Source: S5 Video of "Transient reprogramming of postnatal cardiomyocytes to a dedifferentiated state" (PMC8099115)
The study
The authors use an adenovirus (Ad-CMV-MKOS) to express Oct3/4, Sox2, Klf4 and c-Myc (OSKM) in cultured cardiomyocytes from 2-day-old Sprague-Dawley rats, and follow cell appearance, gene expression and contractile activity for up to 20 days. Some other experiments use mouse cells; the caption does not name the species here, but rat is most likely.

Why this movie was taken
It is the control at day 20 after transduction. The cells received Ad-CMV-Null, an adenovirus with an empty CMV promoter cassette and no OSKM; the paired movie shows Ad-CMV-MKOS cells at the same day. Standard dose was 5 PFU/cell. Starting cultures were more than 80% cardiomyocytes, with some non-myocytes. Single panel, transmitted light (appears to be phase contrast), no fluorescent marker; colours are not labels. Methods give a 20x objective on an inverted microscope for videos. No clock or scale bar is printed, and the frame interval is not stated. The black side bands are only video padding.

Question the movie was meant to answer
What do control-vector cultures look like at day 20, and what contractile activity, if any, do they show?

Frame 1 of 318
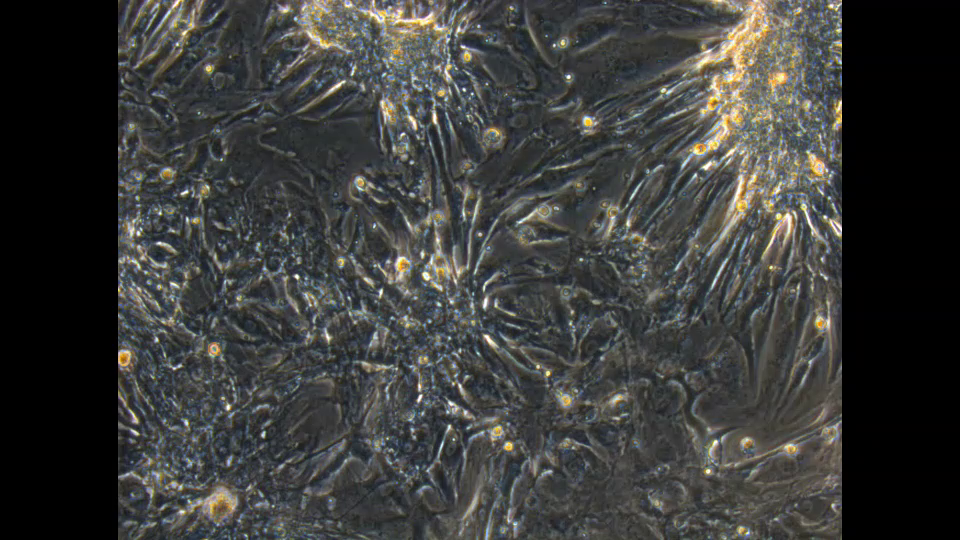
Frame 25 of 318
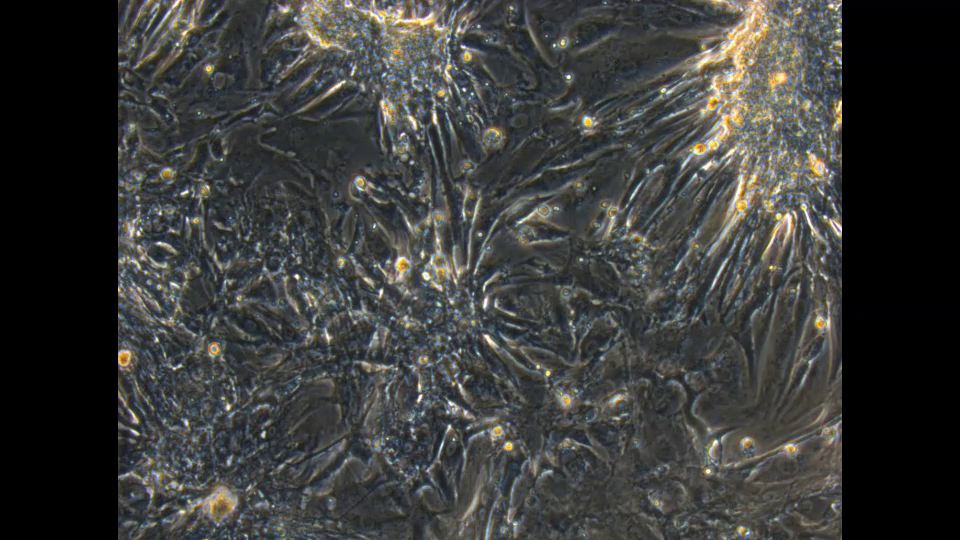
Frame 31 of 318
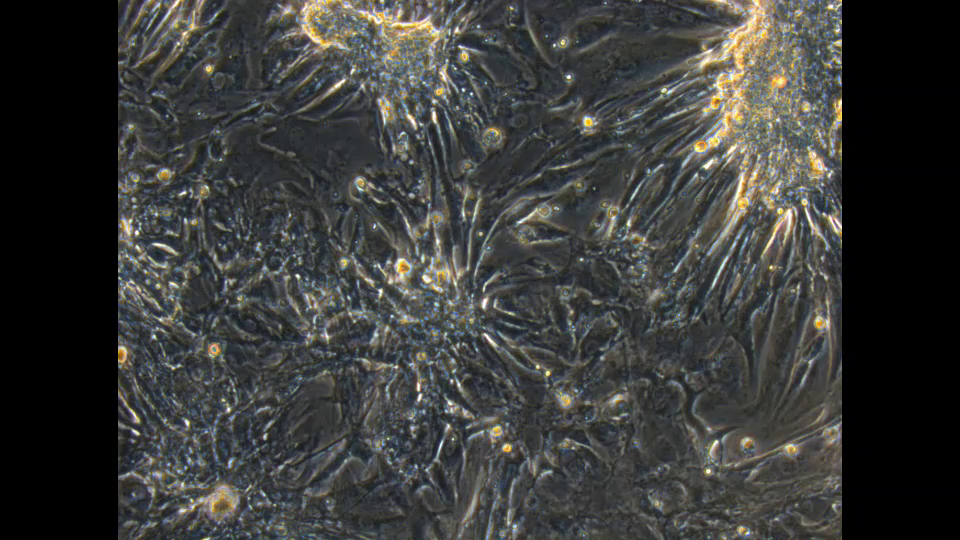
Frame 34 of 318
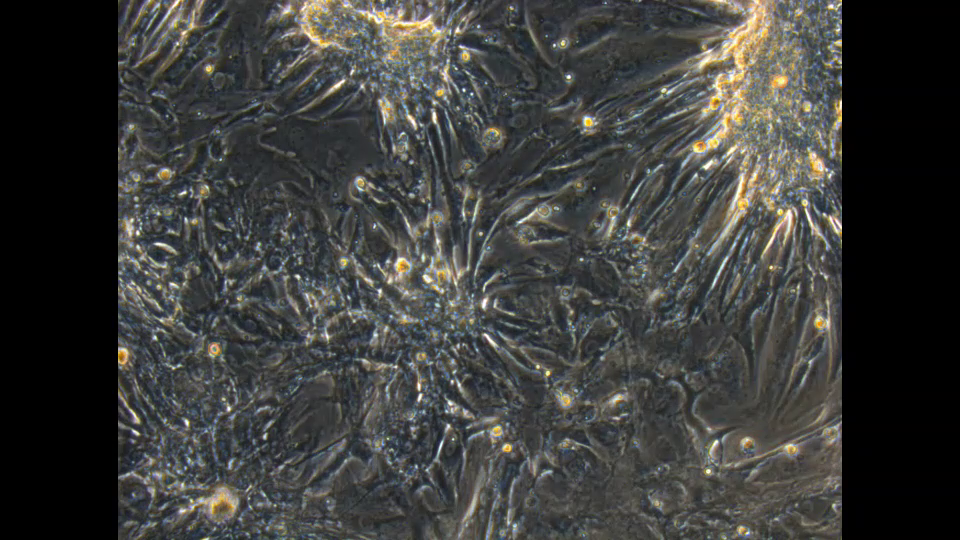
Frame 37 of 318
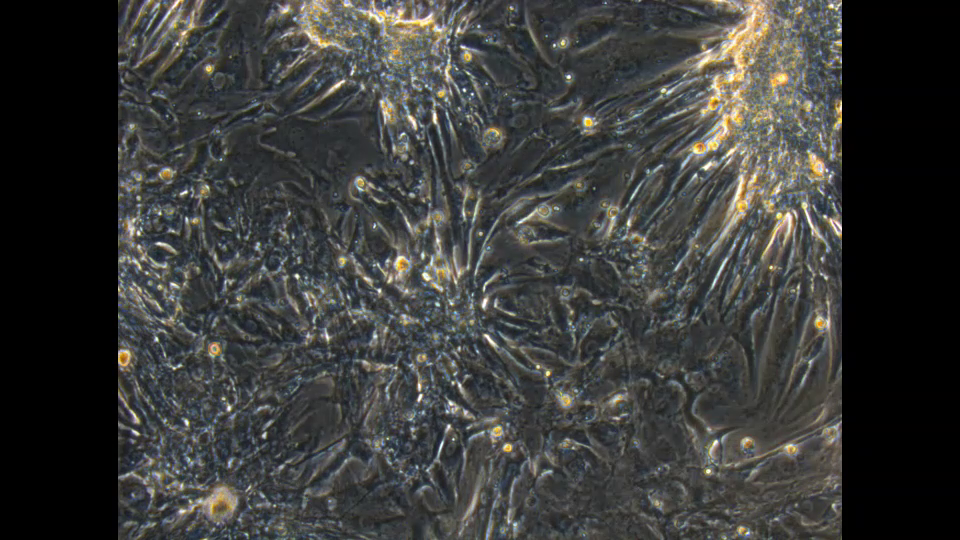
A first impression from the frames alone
One site twitches alone again and again, often at a similar delay after the last network beat. Seen: cells at this edge creep around frames 1-20, then pull and return around frames 79-88, 151-160 and 268-277, without recruiting the mounds. These last three events are centred about 55, 58 and 67 frames after the preceding beat onsets (about 28, 97 and 205), a narrower spread than the beat intervals. Inference: the cells may reload their calcium stores after each beat and then release spontaneously, like an aftercontraction. Established: overloaded stores can release calcium waves after a delay. A weaker movement in the focus around frame 130 does not fit, and three delays could match by chance.

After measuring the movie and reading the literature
Small cell groups twitch alone between shared beats
Between the shared beats of a 20-day-old heart-cell culture, many small patches of cells twitch by themselves, and one patch does so once in each of the three complete pauses at a similar time after the last beat, but three pauses are too few to show that the beat sets this delay.

The needed tests cannot be completed here. Three complete pauses in S5 and two in S6 are too few to show that a beat sets the delay of the twitch that follows, and the movie has no calcium or voltage signal. The one test of site-specific delay over all sites was not significant (p = 0.19 in S5, 0.47 in S6, 0.085 in the two fully visible pauses of S6).

What is seen is simpler. The culture beats as a network near frames 28, 98, 205 and 292. Between beats, small patches pull and return. The first reader was right that this happens at the upper edge of the central focus, but it is not the only place: 27 sites in S5 give such movement, 11 of them with a stricter threshold, and 18 and 11 in S6. The same measurement gives only 2 and 1 in the nearly still S2. Image triplication and codec refreshes limit timing but do not cause the focus events.

The focus moves at seven times, and the three in the claim were a selection; among all six delays, a triple that tight is expected by chance 44% of the time. Yet the focus holds at least three sources. A template taken from any single event of source A finds the same four events, at 5, 86, 152 and 272, and no other between beats. A thus twitches once in 3 of 3 complete pauses, 58, 54 and 67 frames after the beat. Its leads to the next beat vary more, 12, 53 and 20. Random placement gives such similar delays about 10% of the time. Two sites in S6 behave alike, at 48 and 47, and 60 and 56 frames, but other sites do not: (198,32) has 72 and 31.

The movement is largely confined, with 1-5% of tiles moving against 64-74% in a beat. It is not wholly so: some mound tiles also move at 86 and 152.

I infer active contraction of weakly coupled cells. A store that refills and releases calcium is possible; a slow pacemaker reset by each beat predicts the same, so the proposed cause is untested.

The paper reports only that beating persists to day 20, and Figs 2, 4, 5 and 6 show no movement data. The nearest paper I opened, PMC6062622, describes delayed, unsynchronised diastolic release in drug-treated rat muscle. What is left is a modest new setting for a known kind of event, in two movies, one Null and one MKOS.

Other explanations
1) Slow local pacemaking in poorly coupled cells, reset by each beat: about 35%. Predicts the same movement and delay; not separable without calcium or voltage. 
2) Random times, with the repeated delay picked afterwards: about 35% for the timing claim. For: p = 0.099 for A, 0.44 for the best triple, shuffle p = 0.19-0.47. Against: A recovered by each single-event template in 3 of 3 pauses; delay tighter than lead. 
3) Passive pull by a neighbouring or distant contracting patch: about 12%. For: some mound tiles also move at 86 and 152, and sources overlap at 152-158. Against: at 5 and 272 the top mound is still and right-mound movement is 1-3% of tiles. 
4) Codec refresh or vibration: under 5% for the focus events; events at 5 and 86 are away from refreshes, S2 gives 1-2 detections. 
5) Small network beats that fail to spread: possible for the larger 152-158 event, where A leads C by about one image; not tested.

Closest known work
Nearest, opened by passages: PMC6062622. Rat trabeculae given caffeine and isoproterenol show extra diastolic contractions after a silent period, first at 310 +/- 4 ms, with unsynchronised calcium waves in some cells; control trabeculae showed none. Same: local or unsynchronised diastolic activity with a delay after the beat. Different: drugs, pacing, calcium measured. Left as new: many confined twitch sites in an unpaced day-20 culture with no such drug mentioned, seen by movement only. 
PMC8178324 (opened by passages): cell clusters beat at longer intervals than most of their isolated cells; relevant to rival 1. 
PMC13351706 and PMC517946: openings only, not opened; source-sink suppression of local calcium release (model), and separately beating rat myocytes before contact.

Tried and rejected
One source for the whole upper edge: rejected by displacement maps. Codec refresh as cause: rejected for the focus events. Site-specific delay over all sites: not significant. Complete stillness of the mounds: not upheld at 86 and 152. Events at 49-66 removed from the delay tests as vibration. S1, S3 and S4 as timing tests: unsuitable. Conversion to seconds: frame interval unknown.

